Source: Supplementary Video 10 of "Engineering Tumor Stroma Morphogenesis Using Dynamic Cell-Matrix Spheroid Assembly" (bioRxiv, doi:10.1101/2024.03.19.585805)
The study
The authors culture colorectal cancer cell lines in ultra-low attachment, round-bottom 96-well plates, alone or with a small amount of added extracellular matrix (ECM), and compare how the cultures develop. The matrix here is SIS ECM: pig small intestine submucosa stripped of its cells, powdered and partly digested with pepsin into a liquid dispersion.

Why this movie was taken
It belongs to a live-imaging set comparing cell lines and matrix types. The file name gives HT-29 (human colorectal cancer) cells with SIS ECM, day 0 to 3. The usual seeding was 2,500 cells per well and the working SIS ECM dose 125 µg/mL; neither is stated for this file. Single greyscale transmitted-light view of one well, with no fluorescent marker; the matrix is not labelled. 10x objective, 37°C, 5% CO2. Imaging began within 5 minutes of plating, with images every 15 minutes and pauses for feeding. The file has 192 frames, so the exact time per frame is unsure. No clock or scale bar is visible in the frames seen.

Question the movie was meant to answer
How do the position and grouping of HT-29 cells change over the first days with SIS ECM present?

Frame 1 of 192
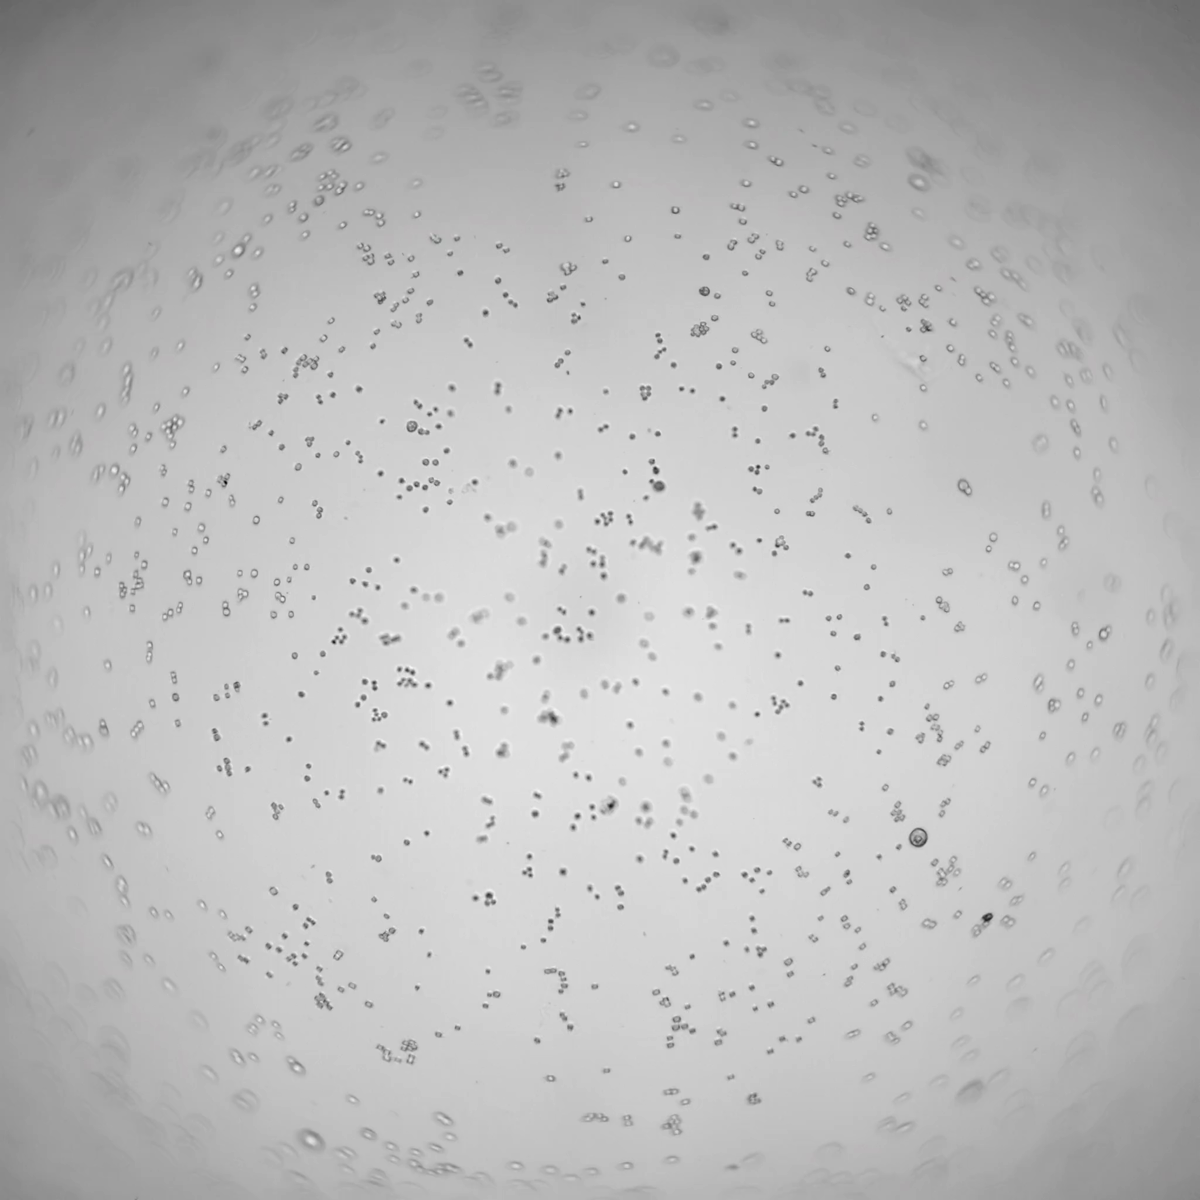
HT-29 cells are epithelial tumour cells that normally hold on to each other through E-cadherin junctions and to matrix through integrins. The ultra-low attachment surface denies them a foothold on plastic, so neighbouring cells and the added SIS ECM are the main things left to grip. SIS is largely collagen I with other matrix proteins. In other work, pepsin-digested collagen reassembles into fibrils at 37°C and neutral pH, and cells bind collagen through integrins such as α2β1. The matrix could therefore bridge separated cells and give them something to pull on with actomyosin. The round bottom also favours gathering, since gravity draws loose cells inward. The experiment asks whether these influences bring the cells together, and in what form.

Minutes after plating, the cells are still a dispersed suspension that has settled, or is settling, over the whole curved floor. They are rounded and unspread, mostly singles, pairs and small groups with no dominant central mass. The small groups are probably incompletely dissociated cells or chance contacts, because junctions have had little time to form. Blurred cells at the centre and rim probably lie at other depths in the bowl, so blur does not indicate poor health. No organised matrix network is evident, but unlabelled thin fibrils could escape detection.

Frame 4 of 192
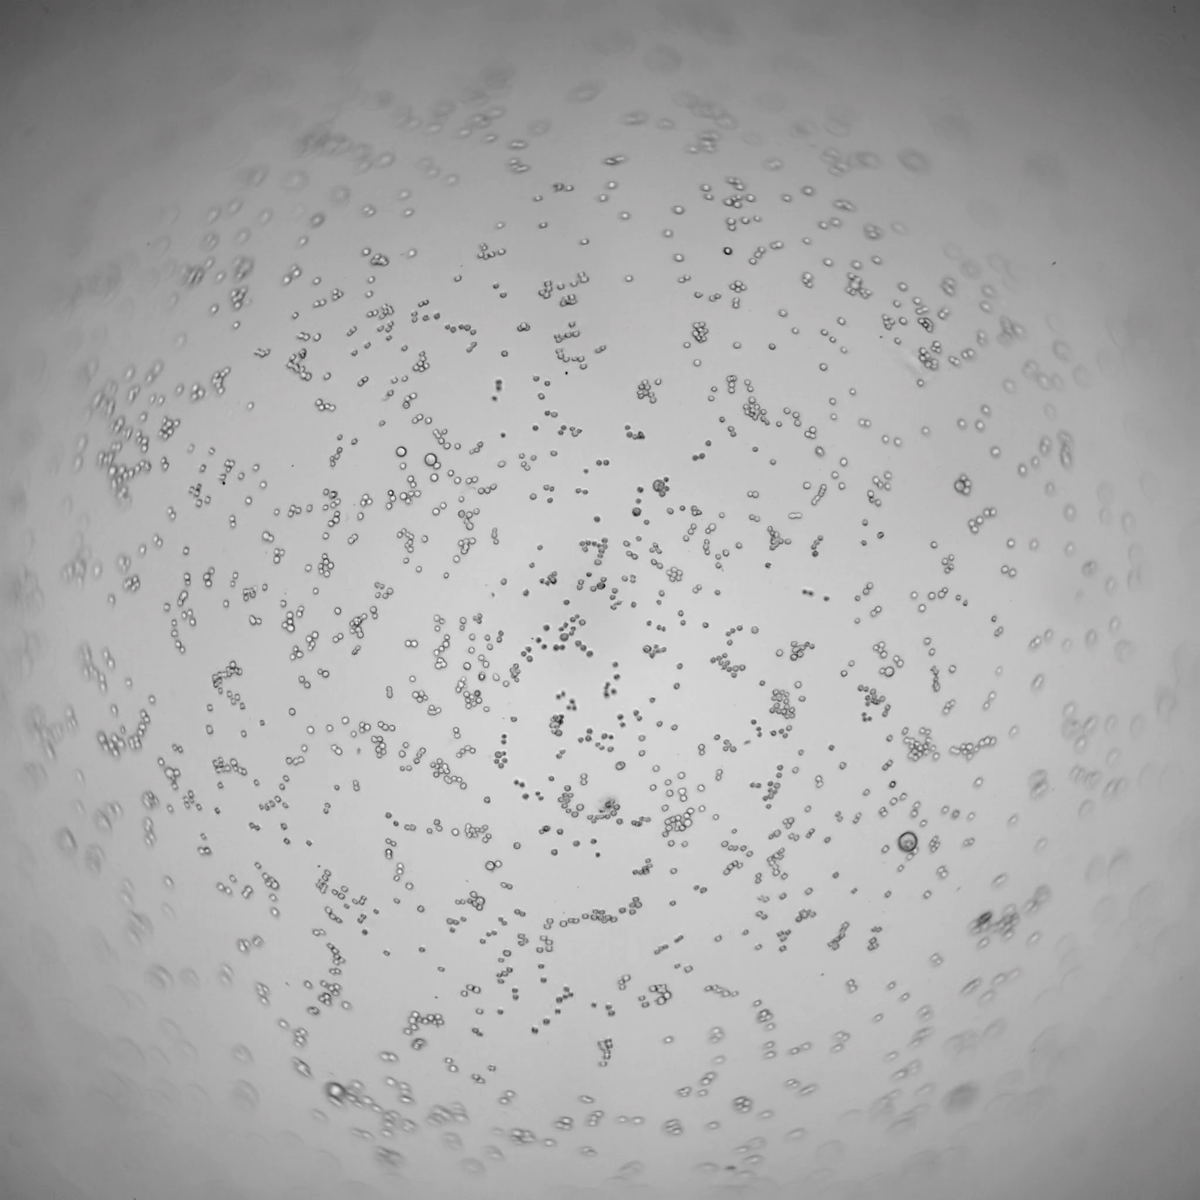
The HT-29 cells are coming to rest, and they stay spread out where gravity alone should have gathered them. Many more are visible than at the start, with the largest rise at the first step. Division is far too slow to explain this in roughly 45 minutes, so sedimentation is the likely source, which means a good part of the suspension was still higher up in the first frame. A focus shift probably adds to the effect, since central cells sharpen while the rim blurs.

In the matching well without added matrix, HT-29 cells slide into one central sheet within the same three frames. Here no central mass forms and several groups soon nearly hold their places, so the SIS ECM is probably already restraining them, on or above the curved floor. HT-29 cells can bind collagen I through α2 and β1 integrins (PMC2374274), although simple entrapment in a forming gel would also hold them.

The cells lie in short chains and loose patches among many singles. Each keeps a round, separate outline, so these are contacts without compaction. E-cadherin may be starting to engage, but chance meetings suffice to explain such small groups.

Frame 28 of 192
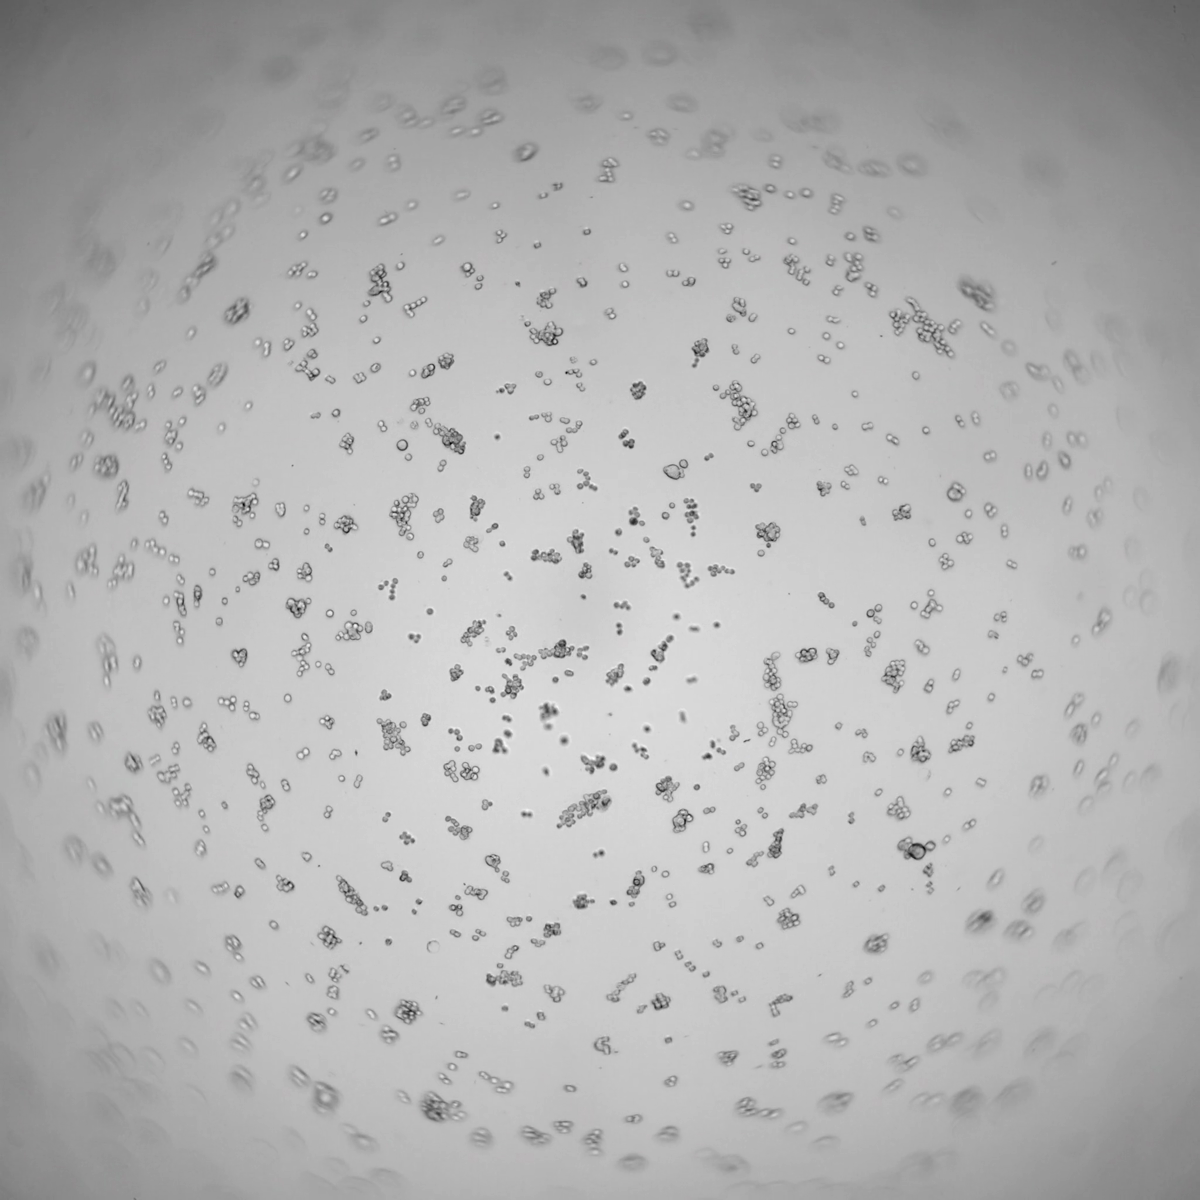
The HT-29 cells are shifting from chance contacts to local cohesion, gathering into many small separate clusters instead of one central mass. Over roughly six hours at the nominal interval, singles become fewer and open space appears between groups. Most regrouping comes in the first third; afterwards many clusters, including elongated ones, hold their places and tighten slowly.

Some clusters are now denser, with cell borders harder to separate, which fits E-cadherin junctions maturing and cortical actomyosin drawing neighbours together. Stacking of cells could also darken them. Many others remain loose, with round cells still distinct, so compaction is only beginning.

The clusters show no consistent inward travel. A shallow slope cannot explain that, because the same cells without matrix have by now pooled at the bottom and begun compacting as one body. HT-29 cells in collagen I stay dispersed as these do, so a collagen-bearing network probably holds the clusters and may guide the elongated shapes, though no fibrils are visible. Some division may contribute cells, but coalescence of neighbours explains the main change.

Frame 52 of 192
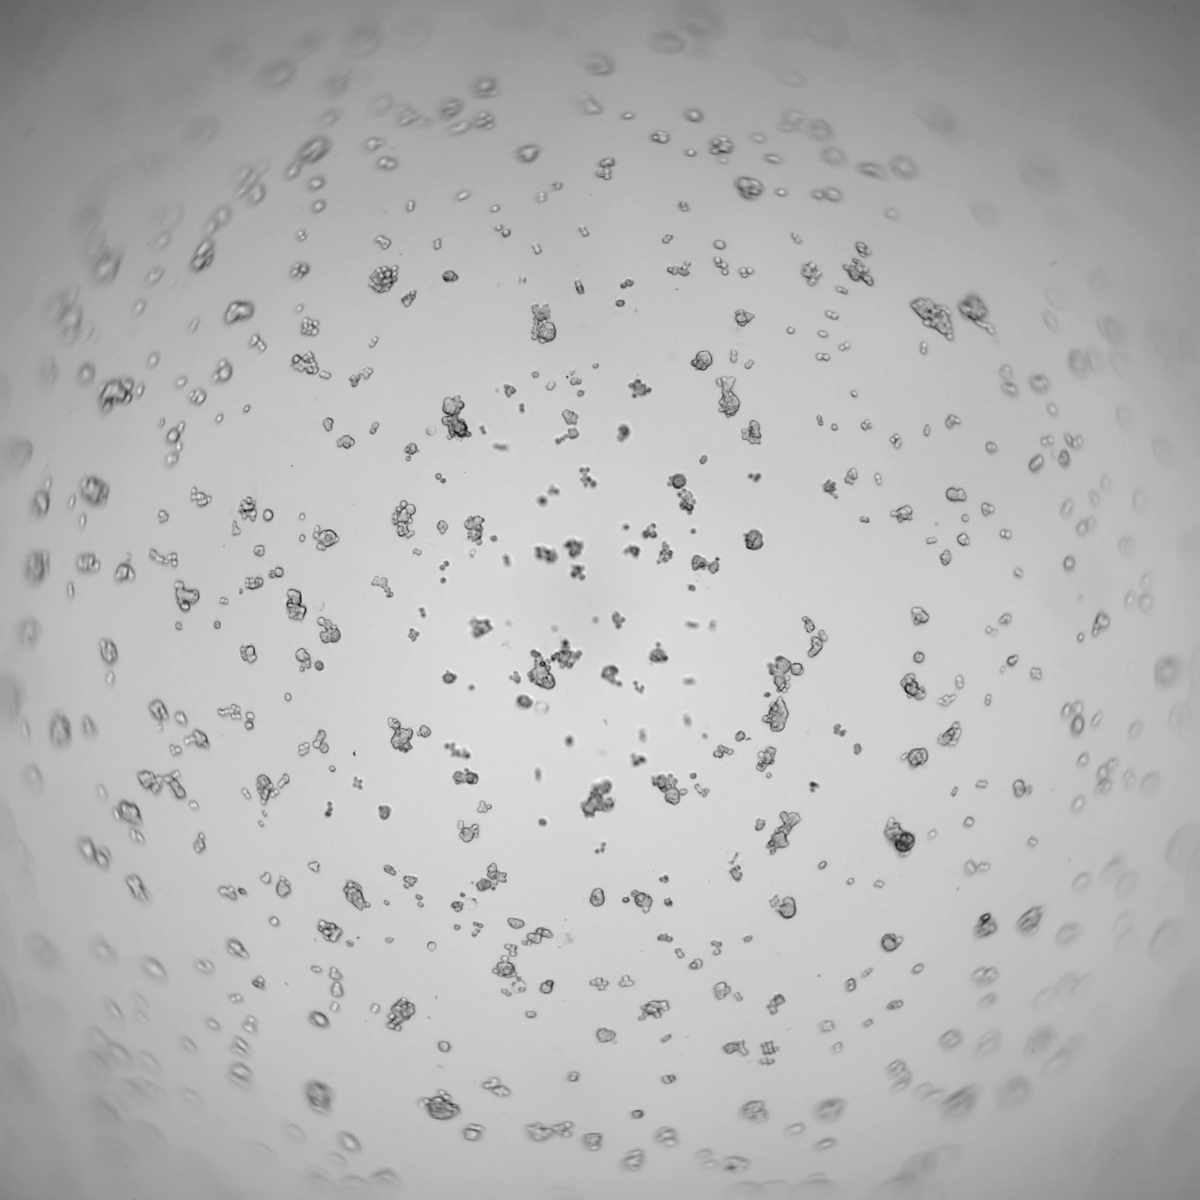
The HT-29 clusters are compacting: cells that merely touched are becoming small cohesive aggregates. Over roughly six more hours, loose patches of round cells shorten into dense, lobed bodies with smoother outlines and blurred internal borders. E-cadherin junctions are probably strengthening while cortical actomyosin minimises exposed surface. The elongated patch just below the well centre shows this clearly, contracting gradually into one stout mass.

Coalescence continues locally. Right of centre, a broken row of cells and small groups draws toward an elongated cluster, mostly in the second half of the interval, while that cluster condenses into separate rounded lobes. Movement across visible gaps hints at unseen SIS ECM strands transmitting integrin-based pull, although cell motility or fluid drift could also contribute.

Compaction works within neighbourhoods, so floor opens between islands and no single central spheroid forms. Many singles and pairs remain. Division may be adding cells, but individual mitoses cannot be resolved.

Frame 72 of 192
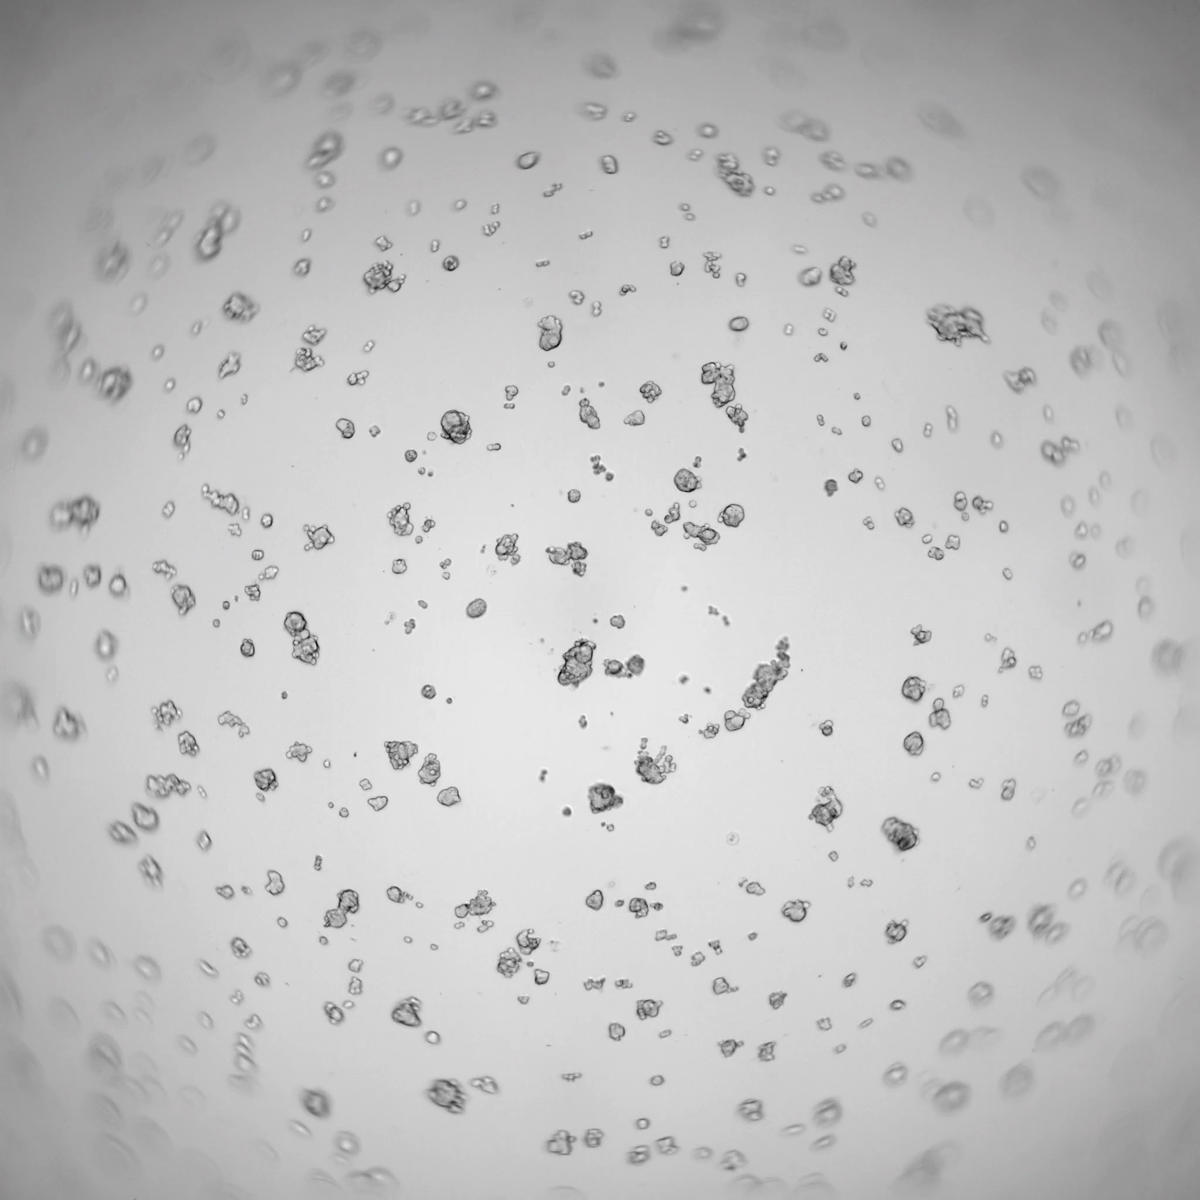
The HT-29 aggregates are now fusing with their neighbours as well as rounding up individually. Right of centre, the separate lobes of the elongated cluster stay distinct for most of these roughly five hours, then join late into one rod, so their earlier separation was temporary. Two clusters in the upper right merge around mid-interval into a single, still irregular body.

Several loose groups become smooth ovals or spheres with obscured internal borders, including one just left of the centre. This resembles tissue-like surface tension: E-cadherin adhesion and cortical actomyosin probably favour cell–cell contact over exposed surface. Fusion is faster than full rounding, leaving rods and lobed bodies.

Movement remains local. One cluster at lower right shifts away from the well centre while its dense neighbour barely moves, so gravity alone is a poor explanation. Pull through unseen SIS ECM is plausible, though motility or local flow could also move it. Many singles and small groups persist, and no central spheroid has formed.

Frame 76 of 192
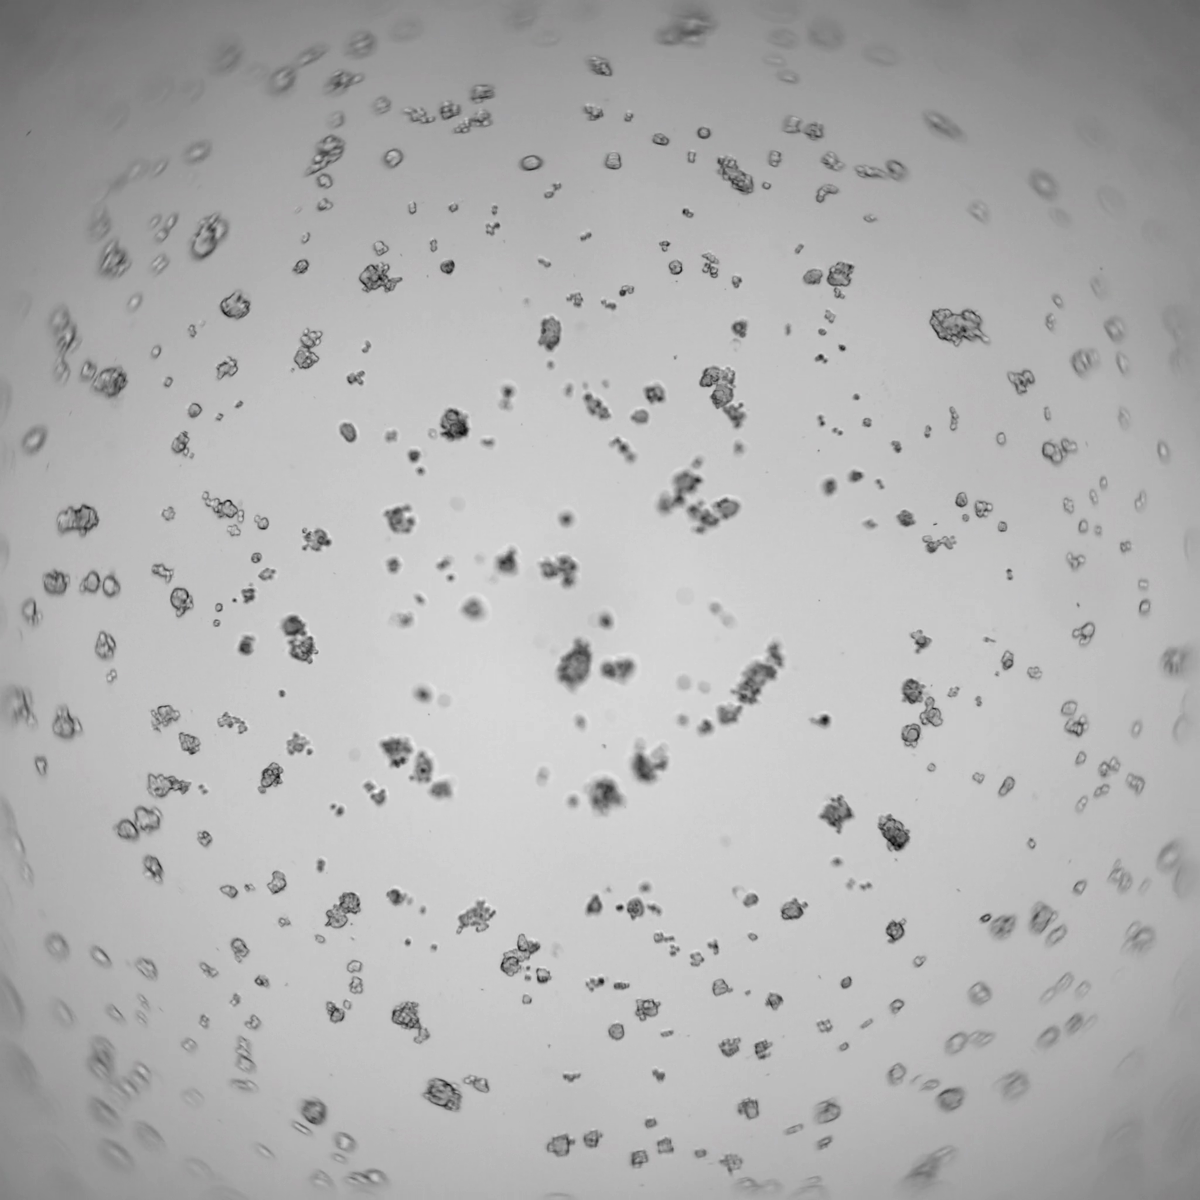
The HT-29 aggregates continue to recruit and join their neighbours over roughly an hour. Above and right of the well centre, a rounded aggregate meets the small groups beside it, while the elongated cluster below closes on another sphere, so separate bodies become a loose, nearly continuous patch. The two lobes beside the large central aggregate join early. At the lower end of the rod one small lobe draws up to it, while the smallest body beyond lines up but stays apart. New contact comes within the hour, but rounding lags, probably because E-cadherin contacts form faster than actomyosin can rearrange whole aggregates.

The lower-right cluster keeps moving outward, and the gap to its dense neighbour narrows steadily. This local convergence fits pull through unseen SIS ECM, although motility or flow remains possible. Bead-like rows of cells still project from one cluster below centre, so compaction is incomplete there.

The late darkening and blurring of central cells comes with a sharper rim, indicating refocusing rather than cell death or renewed lobing.

